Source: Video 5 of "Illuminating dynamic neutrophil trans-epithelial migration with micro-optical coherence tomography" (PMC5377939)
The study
The authors use micro-optical coherence tomography (µOCT), a label-free method with about 1 µm axial resolution, to film human blood neutrophils placed with a polarized layer of human T84 intestinal epithelial cells. The T84 cells grow on the underside of a porous (3 µm) Transwell filter, apical side facing down.

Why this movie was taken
It is part of the basic description of the assay, with untreated neutrophils. At time 0 neutrophils were added above the filter (basolateral side) and the chemoattractant fMLP (100 nM) was in the apical compartment below. Room temperature. Grey level is back-scattered light; no dye or marker is used. Left: 3D side view; the filter appears as two bright lines, with the epithelium beneath it and the glass chamber bottom lower down. Right: the same volume seen from below, facing the apical epithelium. One volume (1 mm × 1 mm × 300 µm, 12.8 s to acquire) every 10 min for 2 h, 13 frames; clock in hh:mm:ss; no scale bar.

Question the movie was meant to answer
Where are the neutrophils relative to the epithelium over time, and how are they distributed across its surface?

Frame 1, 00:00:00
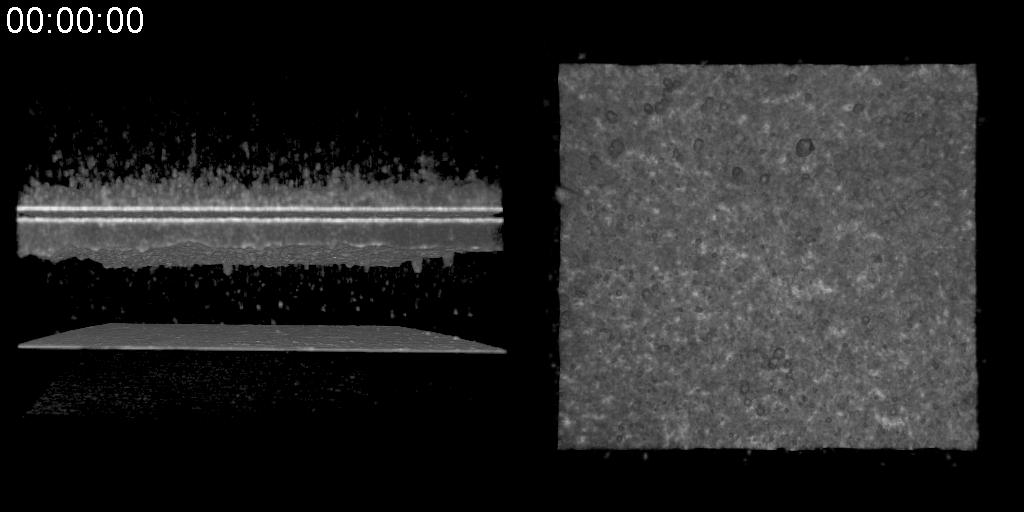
A T84 monolayer hangs beneath the porous filter as a model of the gut lining, its basolateral side against the filter and its apical side facing the fluid above the glass. T84 cells seal their borders with tight junctions. A neutrophil must therefore squeeze through a filter pore, adhere basolaterally (in other work, largely through the integrin CD11b/CD18), work its way between epithelial cells and emerge apically. The cue is fMLP, a bacterial-type formyl peptide that neutrophils sense through formyl peptide receptors; it should diffuse upward through the epithelium and form a gradient. The experiment asks when, where and in what pattern the cells cross.

At the start, the neutrophils are still mainly on the basolateral side: a dense, ragged layer of scattering material rests on the filter, with separate cells above it that are probably still settling. The epithelium forms a continuous sheet, and its apical face is finely mottled with some two dozen dark-rimmed round spots. The largest lines up with a small downward projection in the side view, so some spots are probably domes, perhaps epithelial cells being pushed out, rather than pits. No neutrophil clusters are obvious. Sparse particles already float in the apical fluid. With no label, they could be shed epithelial cells, debris or a few leaked neutrophils, so they set the baseline and are not evidence of migration.

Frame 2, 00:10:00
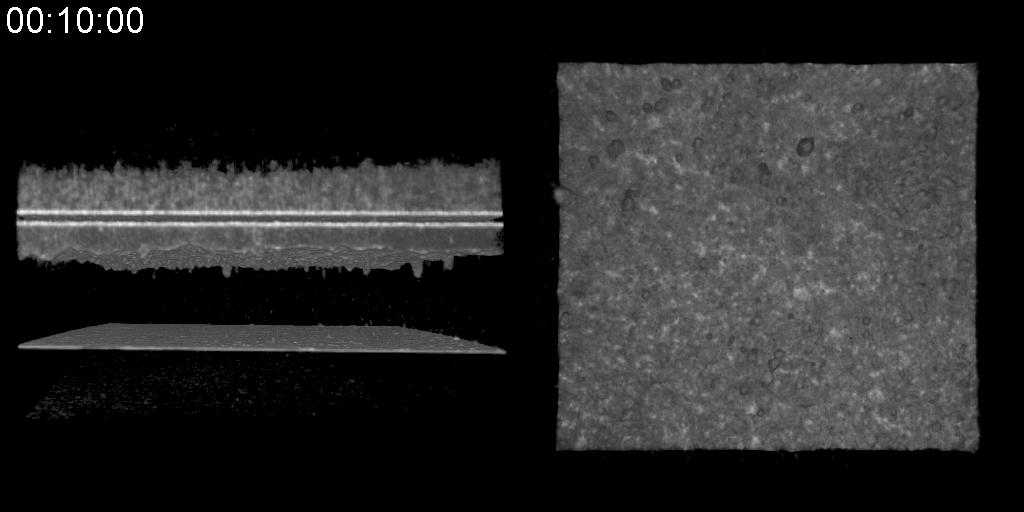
Most of the neutrophils in view have settled and now lie packed against the basolateral side of the filter. The loose cells above it are almost gone, and the dense layer on the filter is about 1.6 times as deep, with a sharper upper edge. Gravity explains this better than chemotaxis: a neutrophil typically sinks a few micrometres per second, so ten minutes is ample for cells from above the imaged volume to join the pile, and cells from higher in the well may still be on their way. Only the lowest cells can reach the pores, so the rest probably form a waiting reservoir while the fMLP gradient spreads upward.

Few, if any, neutrophils have crossed. The epithelium's apical face keeps most of its earlier mottling, spots and small downward projections. One new dark-rimmed bump has appeared where the surface was unmarked at the start; it could be an early emerging neutrophil or an epithelial cell being pushed out. Most of the floating apical particles have gone, probably sunk or drifted away, and no comparable wave has replaced them. Slightly brighter patches within the epithelial layer could be the first neutrophils entering, but without a label they remain ambiguous.

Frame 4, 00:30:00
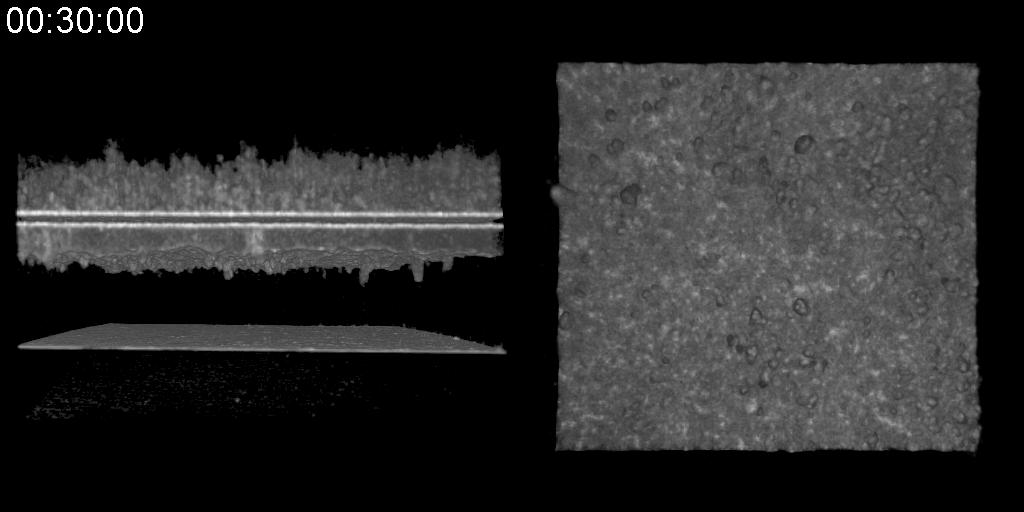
Neutrophils are probably beginning to enter the epithelium, and at local sites rather than evenly. The bright patch in the T84 layer that was ambiguous at 10 minutes has stayed in place and strengthened steadily into a column spanning much of the layer, with another near one edge. Persistent local brightening fits granule-rich neutrophils collecting between epithelial cells, perhaps where an early crosser has loosened the junctions, though a local epithelial change could also scatter more light.

The apical surface is roughening too: the isolated bump that appeared by 10 minutes has enlarged, and further rounded bumps have multiplied, some in a small group and others along one side, while one downward projection has lengthened. These may be the first emerging neutrophils or epithelial cells being pushed out. The apical fluid has no stream of detached cells.

The basolateral layer has deepened by about a fifth since 10 minutes, most of it by 20 minutes, and its top has become jagged. Late arrivals would add depth, and activated neutrophils clumping together would make the peaks; in airway epithelium, neutrophils were also seen clustering basolaterally before they broke through (PMC5557980).

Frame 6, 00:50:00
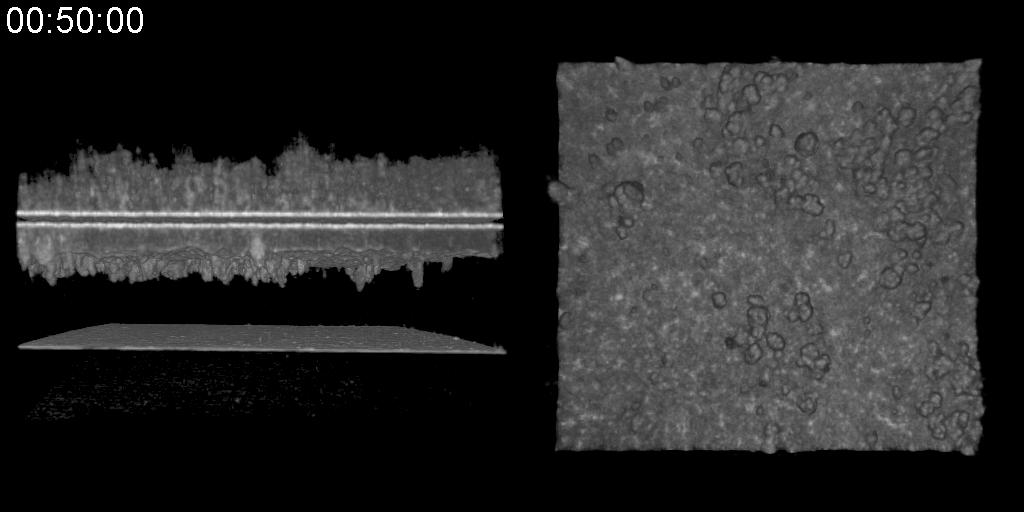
Neutrophils are now very probably breaking out onto the apical surface, in clusters and at an accelerating rate. The rounded bumps grew modestly by 40 minutes, then enlarged and multiplied sharply by 50, mostly at or beside sites already roughened at 30 minutes, while large areas stayed flat. There are now several dozen separate bumps, gathered in a few regions. Many are tens of micrometres across in this 1 mm field, far wider than a neutrophil of about 10 µm, so each is probably a group of cells. This growth favours emerging neutrophils over extruded epithelial cells.

The bright column in the epithelium has condensed into a rounded body nearer the apical side, as if a packed group were advancing toward the fMLP. Crossing at the same sites could reflect junctions opened by earlier cells, neutrophil-to-neutrophil signals such as LTB4 (which migrated neutrophils release to draw in more, PMC5557605), or both. The clusters hang from the epithelium, with no obvious detached cells in the fluid, so the emerged cells are probably adhering apically. The basolateral reservoir stays deep over most of the filter but has thinned by about a quarter near the edge on the side where breakouts are densest. Local crossing would drain it there, although neutrophils moving sideways into mounds would look the same.

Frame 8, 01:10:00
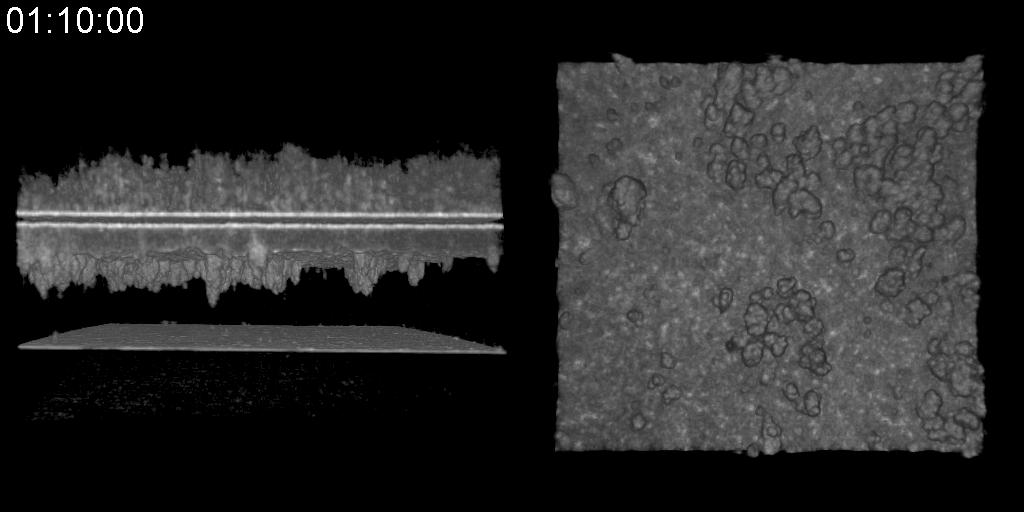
Neutrophils are very probably still crossing, mainly through the breakout sites already in use, and piling up beneath them. The existing clusters widen, crowd together and hang steadily lower through 60 and 70 minutes. Only a few small bumps appear elsewhere, and much of the apical face stays flat. The T84 layer therefore behaves as a sheet with local gateways, although growth at old sites could also include emerged cells crawling together.

The longest projection now reaches well toward the glass, roughly 40 to 50 µm below the epithelium, or several neutrophil diameters. Its outer cells cannot be touching the epithelium, so neutrophils must be holding on to each other. What binds them is not shown. CD11b/CD18 is the obvious candidate, but in a companion recording from this study neutrophils given anti-CD18 antibody still hang in large clusters for two hours, so this integrin alone probably does not explain the cohesion.

A few new specks lie on the glass, where none had been added since 30 minutes; they may be the first cells to drop off. The basolateral pile's tallest peaks are slightly lower, which fits cells leaving but could equally be compaction; its overall depth hardly changes and a large reserve remains.

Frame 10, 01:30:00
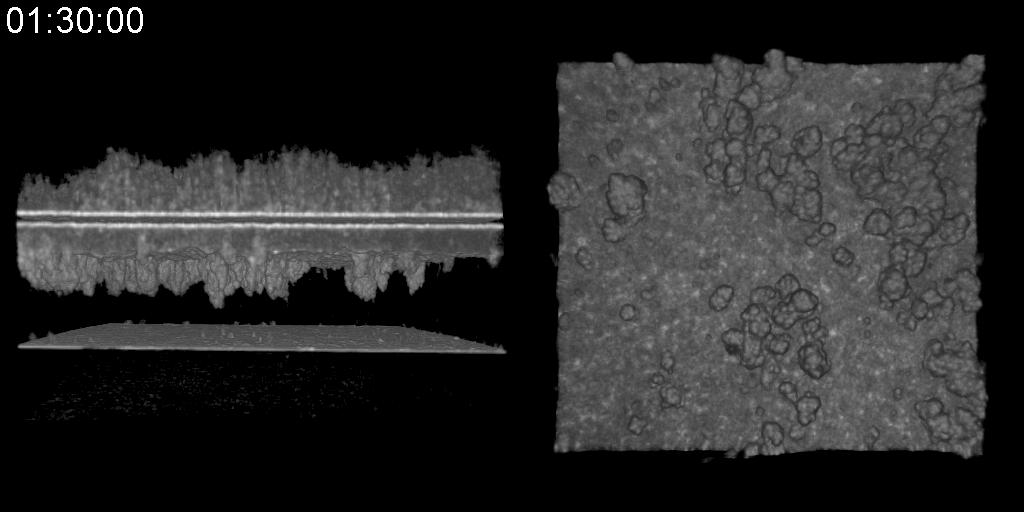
Neutrophils are probably still feeding the established apical clusters, and some are now very likely dropping off. The clusters broaden and merge, including the isolated one far from the main groups, while the flat epithelium between them gains few new sites. Shorter clusters hang lower, but the longest projection thickens with little further lengthening, so growth is slower than during the breakout.

Small bodies on the glass become clearly more numerous by 80 minutes and again by 90. This strengthens the earlier hint of detachment: cells at the tips, held only by their neighbours, may fall under gravity or let go as adhesion weakens. Shed epithelial cells could contribute.

Within the T84 layer, the compact bright body fades and spreads, as if its packed neutrophils had moved on to the apical side, while fainter columns appear beside it, probably newer groups in transit. The basolateral pile changes its peaks and dips but stays deep, so most of the reserve has not crossed.

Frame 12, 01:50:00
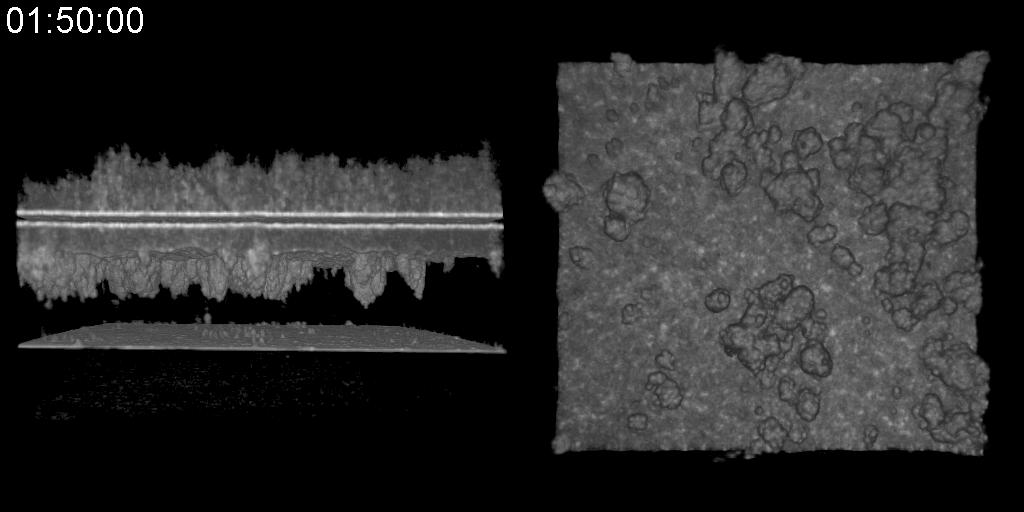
Neutrophils are probably still crossing, but the apical clusters now grow mainly by fusing and are also losing cells. Neighbouring clumps merge into broader masses with fewer boundaries between them, as expected if emerged neutrophils adhere to and crawl over one another. Wide areas of epithelium between them stay flat, so the same gateways still dominate.

Loss is clearer than before: bodies on the glass roughly double in number from 90 to 110 minutes, the longest projection shortens slightly at each step, and by 110 minutes separate bodies hang in the fluid beneath the clusters, one just above the glass. They are very probably neutrophils or small aggregates falling from the tips, though nobody sees the moment of release at this interval. Other projections lengthen, so shedding is local.

Within or just beneath the T84 layer, the original bright column, which had faded at 90 minutes, brightens and widens again in the same place, while the newer column beside it strengthens slightly and then thins. This fits a second group using the old gateway, but an edge-on view of a dense apical cluster could look similar. The basolateral reserve remains deep.

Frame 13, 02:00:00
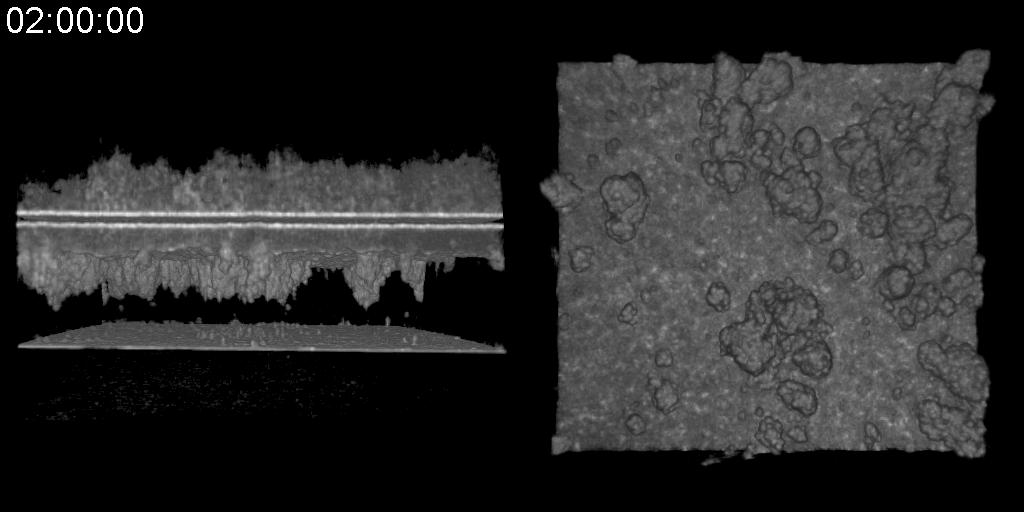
Neutrophils that have very probably already crossed keep merging and shedding at two hours, with little sign of new breakout sites. Two neighbouring clumps beside the central group become one body, and the central clumps press together into a broader mass. In the isolated cluster the large clump changes shape and crowds its small neighbour, but a boundary still separates them, so contact does not always mean fusion within ten minutes. By rough tracing, clusters now cover about a third of the apical face, and the epithelium between them stays mostly flat; the early breakout regions have set the pattern.

Detachment continues: the body hanging just above the glass at 110 minutes is gone, probably landed, while several others now sit beneath the clusters and bodies cover more of the glass. A thin strand hangs from one clump, perhaps a chain of cells close to release. The longest projection of earlier frames barely changes.

Within or just beneath the T84 layer, the original column dims again and its newer neighbour becomes a compact bright spot. The two gateways may be filling and emptying separately, or apical cells may be rearranging. The basolateral reserve is about a tenth thinner than at its peak, and more than a third thinner near the edge over the densest breakouts, but plenty of cells remain. Crossing is therefore probably limited by access through the epithelium or by a weakening fMLP gradient rather than by overall supply.

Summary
Neutrophils resting basolaterally should sense apical fMLP, pass through filter pores and squeeze between T84 cells. Most settled onto the filter over the first 10 minutes, and the pile kept deepening until about 30 minutes. By 30 minutes a bright column spanned much of the T84 layer and small bumps were multiplying on the apical face, probably the first local entry and emergence. Between 40 and 50 minutes the bumps enlarged sharply into several dozen multicellular clusters, very probably neutrophils. Until about 70 minutes these grew mainly where the surface had already roughened, and hung several cells deep, so emerged cells must adhere to one another. The first few bodies reached the glass at about 70 minutes and their number rose steeply from 90, while clusters fused and bodies hung beneath them, so shedding is very likely. The basolateral reserve thinned only about a tenth from its peak, but by more than a third near the edge over the densest breakouts, so overall supply probably did not limit crossing. The T84 layer acted as a barrier with local gateways grouped in a few regions.

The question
The movie answers this partly: distribution clearly, crossing by inference. Neutrophils are almost all basolateral at 0 to 10 minutes. They are probably entering the epithelium by 30, are very probably on the apical surface by 50, and collect on the glass from 70 to 90 onward, while many remain basolateral throughout. Their apical distribution is strongly patchy: the frames from 50 minutes onward, especially 70, 90 and 120, show crowded clusters separated by wide, flat epithelium, with roughly a third of the surface covered at two hours. The same regions dominate as clusters enlarge and merge. The same sequence of basolateral clumping, breakthrough in groups and shedding was seen across airway epithelium (PMC5557980). Without a label, cell identity is inferred from timing and growth. Ten-minute intervals hide individual crossings, and without an fMLP-free control this movie cannot prove chemotaxis.

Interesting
Gateways are probably not marked by the spots visible beforehand. Of 26 dark-rimmed spots at time 0, 8 lie where clusters stand at two hours, no more than expected from the third or so of surface those clusters cover; many others stay small, and the isolated cluster arose where nothing was visible. Weak junctions could still exist unseen. Confidence is moderate, from one field. Imaging junctions and permeability before adding neutrophils, then mapping breakouts, would test this.

Emerged neutrophils form hanging, fusing clusters instead of spreading singly. This shows cell-to-cell adhesion, perhaps with LTB4 relay. A companion recording shows neutrophils given anti-CD18 antibody still hanging in large clusters at two hours, while antibody-control clusters have largely dropped off. CD18 is therefore unlikely to be the main glue, and may even help cells let go. Confidence is high for clustering and low for mechanism. Blocking LTB4 receptors or other adhesion molecules after emergence would test alternatives; fluorescent neutrophils would confirm identity.

One bright column within or just beneath the T84 layer strengthens, fades, brightens again and dims at the same place, and a second appears beside it from about 80 minutes. Neutrophils may pass in bursts through a lasting gateway. Confidence is low, because apical clusters seen edge-on could mimic this. Faster volumes with labelled neutrophils and a junction reporter would show whether gateways open repeatedly.

